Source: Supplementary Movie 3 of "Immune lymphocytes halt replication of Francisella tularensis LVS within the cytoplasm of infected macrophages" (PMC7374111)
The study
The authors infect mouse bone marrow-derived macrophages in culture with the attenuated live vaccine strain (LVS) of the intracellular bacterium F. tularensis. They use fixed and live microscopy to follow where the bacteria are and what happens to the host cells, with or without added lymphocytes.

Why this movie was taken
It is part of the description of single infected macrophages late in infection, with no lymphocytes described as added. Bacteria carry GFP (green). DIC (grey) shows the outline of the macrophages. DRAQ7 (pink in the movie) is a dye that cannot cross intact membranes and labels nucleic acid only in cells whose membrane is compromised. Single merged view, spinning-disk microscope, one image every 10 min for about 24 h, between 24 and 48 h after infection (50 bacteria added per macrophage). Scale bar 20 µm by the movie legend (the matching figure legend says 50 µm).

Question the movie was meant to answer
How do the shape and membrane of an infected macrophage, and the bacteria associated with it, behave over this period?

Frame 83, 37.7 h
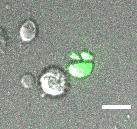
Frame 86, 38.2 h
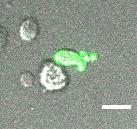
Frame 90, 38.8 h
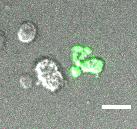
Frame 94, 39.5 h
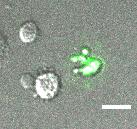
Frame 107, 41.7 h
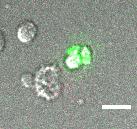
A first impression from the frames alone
Over eight hours of reversible lobing, with bacteria carried in membrane-enclosed lobes and no lasting DRAQ7 signal. Seen: from 37.0 h the infected cell throws out GFP-filled lobes, strings them into beaded arms (38.8, 39.0, 43.2, 44.5 h) and gathers them again (41.7, 45.3 h). DRAQ7 stays negative while the same dye marks the neighbour's lysis at 39.8 h. Known: classical apoptotic blebbing usually ends sooner, in separate bodies. Inference: the cortex keeps contracting, so ATP supply probably persists in a heavily loaded host. This could be stalled apoptosis, non-apoptotic blebbing of a detached cell, or a bacterially altered cortex. It would keep bacteria sheltered in mobile packets for hours.

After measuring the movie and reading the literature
Infected macrophage blebs for hours, then bursts
In one filmed mouse macrophage packed with Francisella, bacteria-filled lobes pushed out and drew back for about eight hours with no detected entry of a death dye, until the cell burst within one 10-minute interval and spilled most of its bacteria, much as the authors themselves describe.

What cannot be tested comes first: no caspase, actin or ATP reporter, no z-stack and no uninfected detached cells exist in this material, so the cause of the lobing is open. A DIC comparison with a neighbour was tried and could not tell a quiet cell from a blebbing one.

The description itself holds, in 1 of 1 GFP-filled cell in this movie. A small appendage is present from about 35.0 h; from 37.0 to 45.3 h the cell keeps extending bacteria-filled lobes and gathering them in. Its outline overlaps less from frame to frame (0.63-0.67 against 0.84), though solidity and form factor do not show the change. It gathers repeatedly, 2-4 times depending on threshold. A fixed ghost nearby drifts at most 1.4 px.

DRAQ7 is not detected over the cell before rupture. Red of the strength later seen in its own ghost, added onto the brightest GFP, would have been noticed in 51 of 51 frames, if display colours add and the nucleus is in focus. The authors' DRAQ7 row agrees.

The reader's window stops just before the informative moment. Between 45.3 and 45.5 h the cell bursts: green scatters, falls to near the display baseline within about 30 min, and one DRAQ7-stained ghost remains. No lobe had left in 51 frames. The lobes were therefore probably parts of one cell, an inference from single planes, and for this cell "mobile packets" is not supported: most bacteria were released at rupture.

Infection is not shown to cause the lobing. Two neighbours without visible GFP also bleb, one for about 1.5 h before a DRAQ7 flash, one for at least 2 h until the movie ends; they may be lightly infected. The long form repeats in 0 of 2 other movies; in Movie 2 a GFP-filled cell forms nearly static beads and breaks up after about 1.75 h.

The likeliest account is slow apoptosis-like blebbing ending in secondary lysis, as described for dying mouse macrophages, with beads pulled back as in infected THP-1 macrophages. Blebbing of a living, rounded cell remains possible. Persisting ATP is plausible but unmeasured.

The source paper already says this macrophage formed dynamic blebs "for a few hours", became DRAQ7-positive and spilled unaggregated bacteria, and shows it in Fig. 3D. What is added is small: a measured length of about 8.3 h, regathering, and blebbing neighbours, all from single cells.

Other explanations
1. Non-apoptotic blebbing of a rounded, poorly attached but living cell (25%). For: repeated gathering, whole-cell movement, no dye entry for hours. Against: it ends in lysis, and blebbing neighbours in the field include one that dies. Untested: no caspase reporter.
2. Francisella alters the cortex or delays lysis and so prolongs blebbing (10%). For: the one infected cell blebs longest in this field; Pseudomonas ExoS makes bacteria-holding blebs and delays lysis. Against: 1 of 2 GFP-filled lobed cells (Movie 2) lasts only about 1.75 h; 2 GFP-negative neighbours also bleb. These may be lightly infected, so the comparison is not clean.
3. Lobes are separate apoptotic bodies drifting together (about 4%). For: single plane, 10-min sampling; in Movie 2 frame 65 some beads keep GFP while others change; in frame 130 the residue of green lies partly away from the ghost. Against: no piece leaves in 51 frames, lobes regather, and at rupture only one ghost remains.
4. Artefact of focus, drift, saturation or hidden DRAQ7 (about 1%). Against: fixed neighbour, DIC outlines, red-injection test, separate DRAQ7 row. Focus changes may still alter apparent lobe shape.

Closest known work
PMC7374111 (opened): nearest; the same cell with the same conclusion. Left as new: the measured duration (about 8.3 h against "a few hours"), regathering, and blebbing in two GFP-negative neighbours.
PMC12817897 (opened): influenza-infected THP-1 macrophages; beads pulled back, fused or re-internalized. Same reversible beading; differs in virus, thin filaments and partly pinched-off bodies.
PMC4490561 (opened): apoptotic monocytes with beads-on-a-string; beads shear off; imaging ran 4 h.
PMC5216131 (opened): apoptotic macrophages bleb then balloon by DFNA5; without it they fragment and do not lyse even after 8 h of treatment; no bacteria.
PMC8853526 (opened): Pseudomonas in blebs of epithelial cells, ExoS delays lysis; different host and toxin.
PMC10470500 (opened): Francisella delays macrophage apoptosis; population assays, no lobes.
PMC4786427 (opened): Francisella passes between living macrophages on contact; none seen from lobes here.

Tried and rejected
Failed or adverse measurements: the DIC shape-change comparison with the GFP-negative neighbour cannot tell quiet (0.655) from blebbing (0.645) and is discarded. "Three cycles" is withdrawn, because the count runs from 2 to 4 completed gatherings with threshold. Distance-transform lobe counts (median 2), solidity and form factor do not separate lobing from earlier frames, when the outline was already irregular. Overlap had begun falling before frame 79.
Rejected explanations: drift, repeated frames, DRAQ7 hidden by GFP. Pink pixels at y=127-128 are edge noise. "Sheltered mobile packets" is rejected for this one cell: no lobe left it in 51 frames.
Nine searches found no other paper on hours-long lobing of Francisella-filled macrophages; they cover titles and abstracts only.

